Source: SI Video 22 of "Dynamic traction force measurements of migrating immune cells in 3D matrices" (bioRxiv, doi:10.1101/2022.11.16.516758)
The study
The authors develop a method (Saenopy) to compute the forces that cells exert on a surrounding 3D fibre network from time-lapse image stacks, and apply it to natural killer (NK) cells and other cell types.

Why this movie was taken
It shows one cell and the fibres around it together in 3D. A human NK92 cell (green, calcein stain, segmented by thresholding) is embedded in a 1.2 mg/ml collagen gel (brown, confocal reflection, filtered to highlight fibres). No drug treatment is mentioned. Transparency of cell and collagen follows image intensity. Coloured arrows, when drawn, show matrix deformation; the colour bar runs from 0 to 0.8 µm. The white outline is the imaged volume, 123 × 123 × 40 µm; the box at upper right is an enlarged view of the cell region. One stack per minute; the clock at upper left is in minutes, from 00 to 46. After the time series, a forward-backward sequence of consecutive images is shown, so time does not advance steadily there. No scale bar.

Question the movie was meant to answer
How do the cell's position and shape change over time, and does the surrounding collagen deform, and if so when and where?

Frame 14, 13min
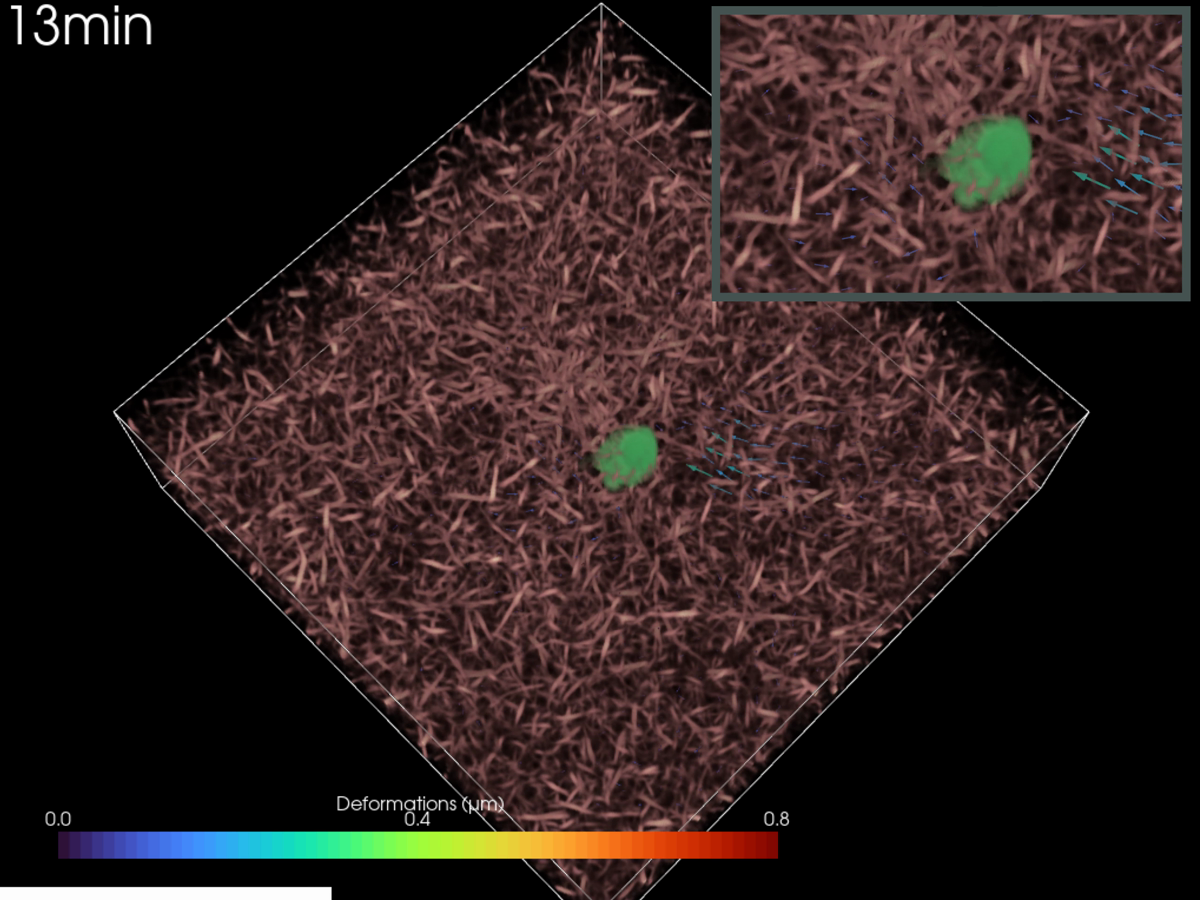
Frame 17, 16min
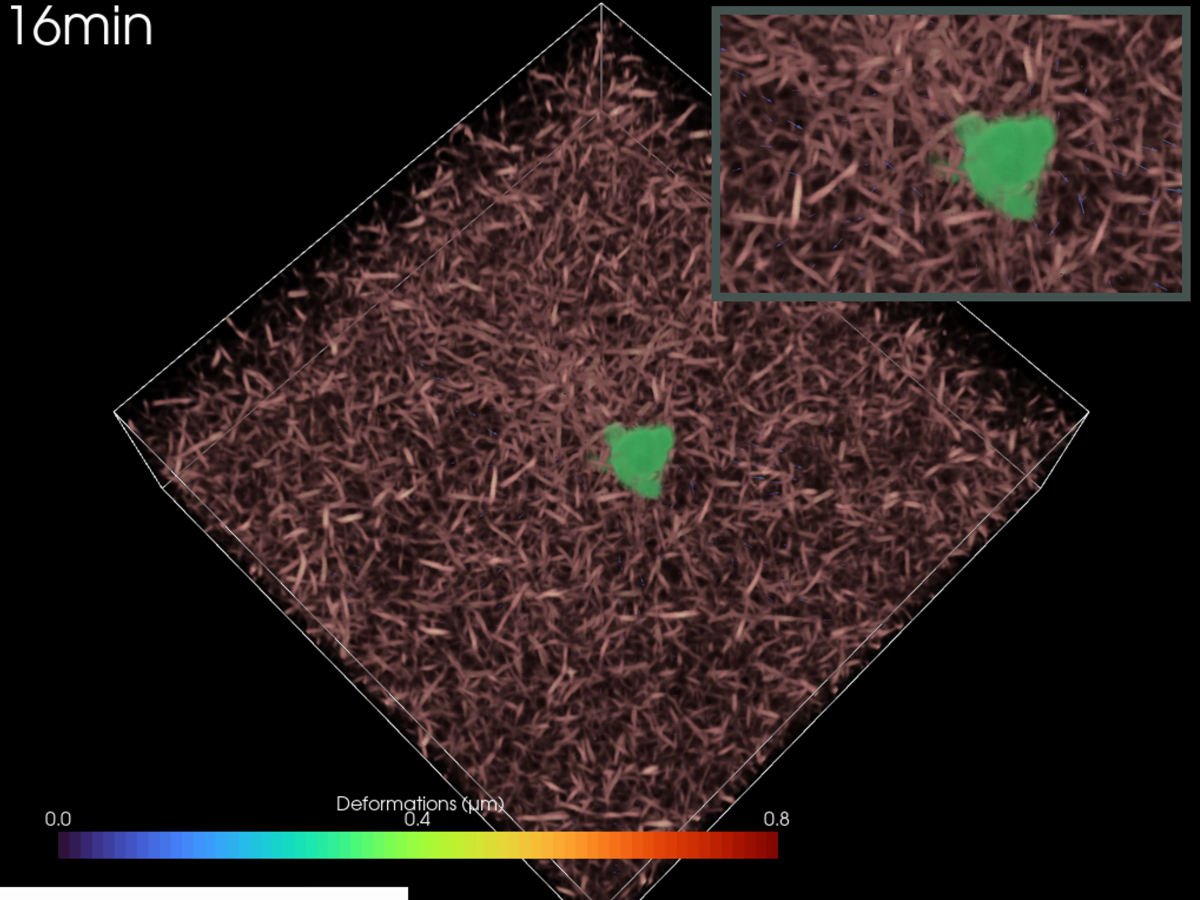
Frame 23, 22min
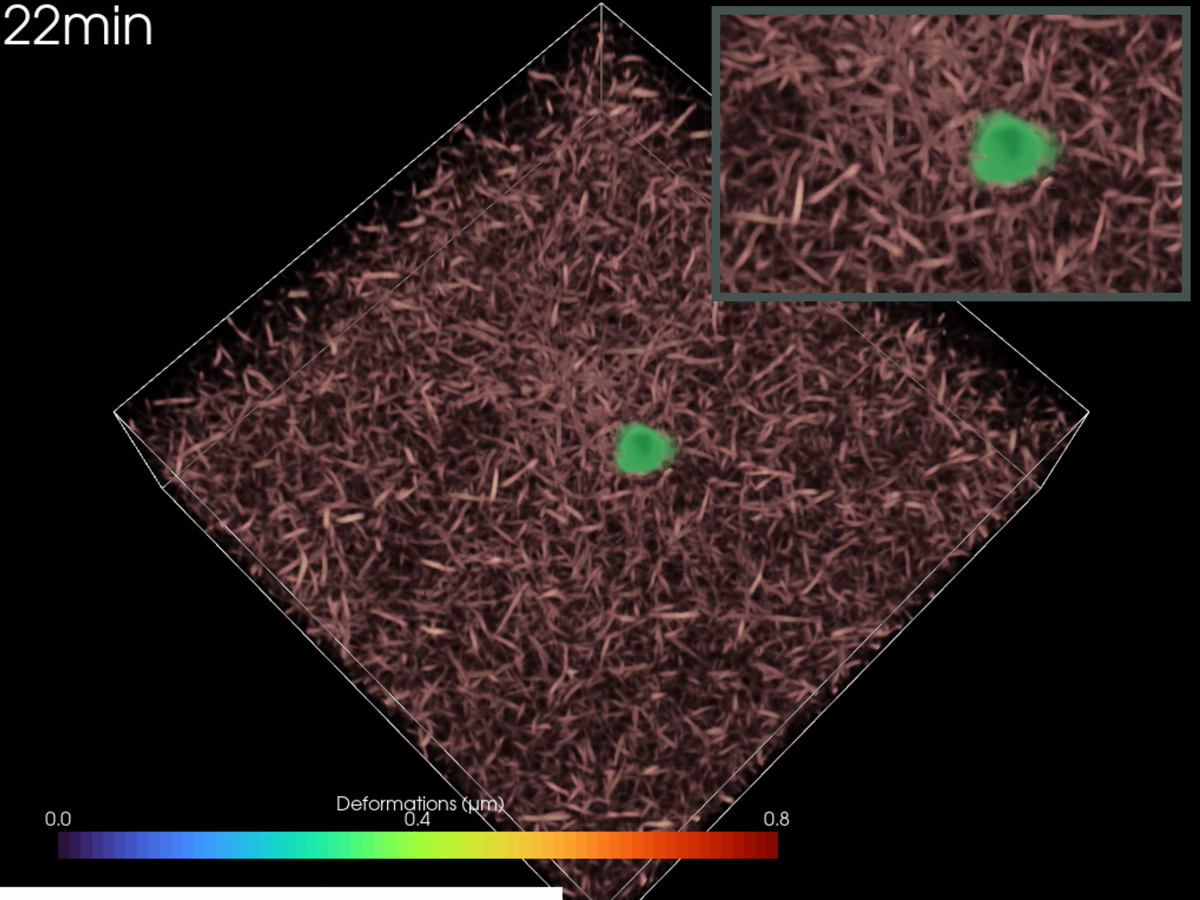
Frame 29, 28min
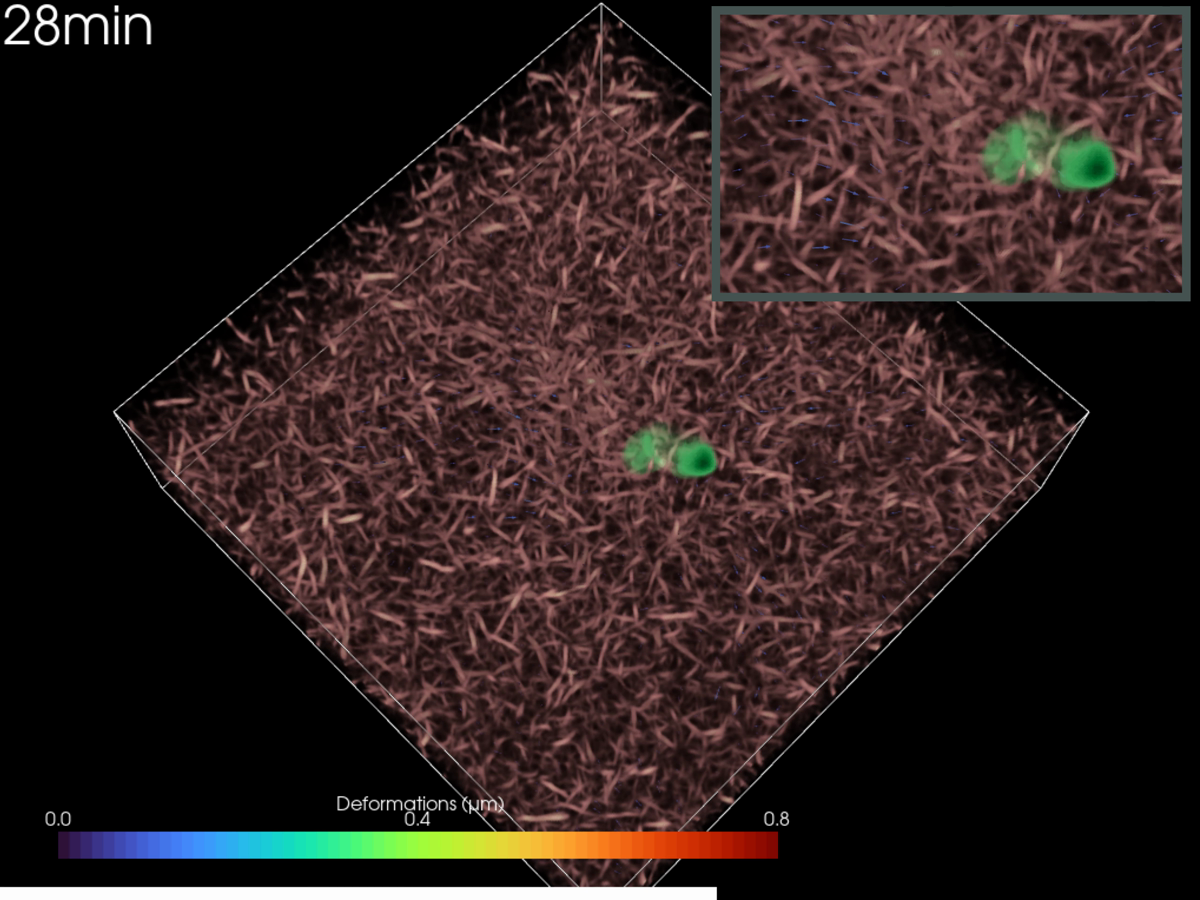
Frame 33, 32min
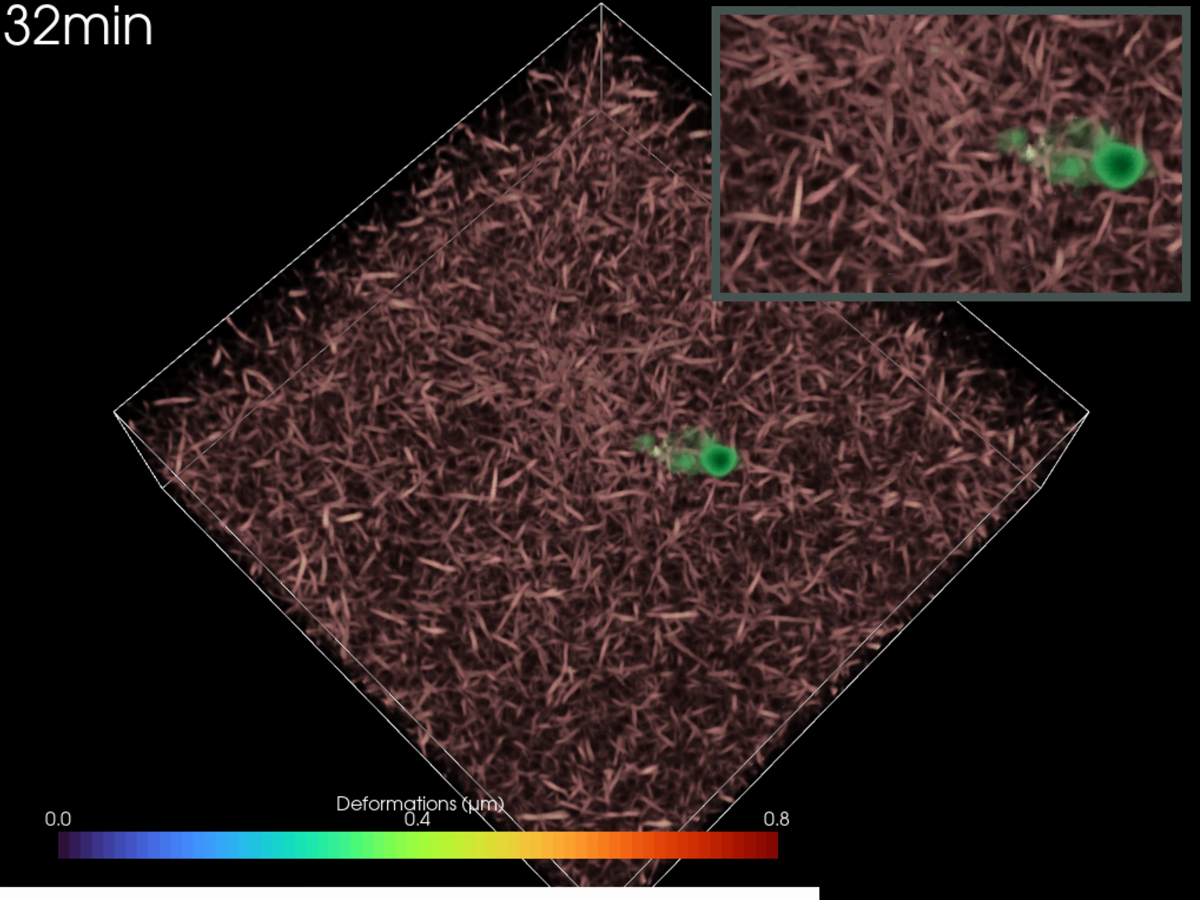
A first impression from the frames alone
The patch of collagen pulled at 13 min is about where the cell front goes and stalls 15 minutes later. Seen: at 13 min the inward arrows ahead form a compact patch about 5-15 µm beyond the visible edge, while the body stays still. In projection, the front lobe enters this region at 27-29 min and stays there to 46 min. The first pull at 01 min had a different axis, which the cell did not follow. Inference: a thin or dim extension may have gripped this site, and the cell may later have followed the path it tested or slightly remodelled. Alternatively, persistent polarity explains both the pull and the later advance. Depth is unresolved, and one match could be chance.

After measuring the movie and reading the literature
Brief gel tug does not set later path
In one immune cell, a patch of collagen tugged at 13 min was largely released within about two minutes and entered by the cell front about 15 minutes later; across this cell's pulls, the direction it was already moving matched the later path better than the pull direction did.

The tests that would settle the claim, a depth match, an unthresholded membrane label and a comparison across many cells, cannot be run on this rendered movie. The one test that could be run within this cell went against it.

An NK cell in collagen pulls a patch at 13 min, and about 15 min later its front sits there. This was seen once, in one cell. In projection it is real: drawn arrows lie about 6-29 µm ahead of a still body, and the dense lobe occupies the near part from 28 to 46 min. Fibres measured independently of the arrows moved inward there by about 0.1 µm and back the next minute. The pull is not exceptional. Its strongest sector ranks 10th of 38 minutes, and front and rear pulls are about equal.

Did the pull predict the path? Among the 12 strongest pull sectors, 4 pointed within 45° of the next 15 minutes' heading. For the same minutes, the previous five minutes' heading did so in 7 of 10. Over all eligible minutes the pull error was 85°, near the permutation mean of 88° (p=0.08, minutes not independent), while prior heading gave 39°. Existing polarity is thus the simpler predictor. For the 13-min event alone the pull bearing (2°) is closer to the later path (3°) than the earlier drift (-18°) is, which is why it looked striking.

Did the pull leave a prepared track? Against 9 min the patch is drawn in to 13 min, then neutral or slightly outward along the travel axis by 15-27 min. Two results qualify this: a small vertical offset persists, and between 0 and 6 min the patch had moved about 0.3 µm inward with little recovery. Lasting displacement from that earlier contraction, or drift, is not excluded.

The first reader's contrast with the 01-min pull fails: the cell moved 11.6 µm along that axis, mostly in the same minute. Neither of two other movies, judged by eye, shows a pull ahead long before entry.

Seen: the overlap, the weak pull and its release. Inferred: a brief contraction on an existing heading, about 65%. Cause and any hidden extension are untested. The source paper reports force bursts and zero-lag force-speed correlation in 52 cells (Fig. 2e); its figures I opened, including Fig. 1 and SI Figs 5, 6, 7 and 12, do not test this. The nearest paper opened, on slingshot migration (PMC6414652), has stationary pulling followed by movement in the prior direction. Only the long gap differs, and that rests on one event.

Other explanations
1. A hidden thin extension gripped the site and guided the later advance. About 10%. FOR: overlap, still body, compact arrows. AGAINST: no extension visible, release by 14-15 min, protrusions to other sides at 16 min, 0 of 2 other movies. Thresholded calcein cannot exclude it.
2. Lasting displacement from the 0-6 min contraction opened or aligned that side. About 8%. FOR: 1.6 px inward shift, little recovered by 26 min. AGAINST: arose before the 13-min event; may include drift; no fibre alignment was measured.
3. Chance overlap. About 10%: a match within 20° has probability 0.11 on a projected circle.
4. Noise or stage drift. About 7%. FOR: whole-field jumps of 1-2 px at 12-14 min, rank 10 of 38. AGAINST: sign reverses next minute after affine correction.

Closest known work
Nearest opened, in passages: PMC6414652 (slingshot migration). Same: stationary cells pull fibres, then move with recoil, preferentially in their prior direction. Differs: mesenchymal cells, mostly aligned fibres, recoil simultaneous with the jump; here release came about 13 min earlier.
Source preprint 10.1101/2022.11.16.516758, opened: same cells and bursts, no path test.
PMC7480866, opened in passages: simulated push-pull (finger adheres to ECM node, contraction pulls the body) with unsuccessful cycles; does not study choice of direction.
PMC9098560, opened in passages: bladder cancer cells displace collagen at front and rear, 10-min intervals.
PMC12889812: search opening only, not opened.
Left as new: only a 13-min gap between a reversible pull and entry, seen once.

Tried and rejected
Arrows as total deformation: unlikely for this movie, since measured between-frame motion matches arrow sign at 13 and 14 min and most sectors do not rebound at 1->2 min (6 of 8 inward, 2 slightly outward).
Dropped from my first version: 'the front is the strongest inward sector' (not stable to sector width); 'no retained inward displacement' without its 9-min baseline; and use of the 27-29 min pull as strong support, because the lobe then overlaps the patch (13-15 vectors) and the strongest inward sector is rearward (-150°). Same-minute motion matched pull bearing within 45° in only 3 of 12, so this movie does not itself show pull direction following movement.
Depth could not be tested. First PIV run covered 10 pairs, the cropped run 47.

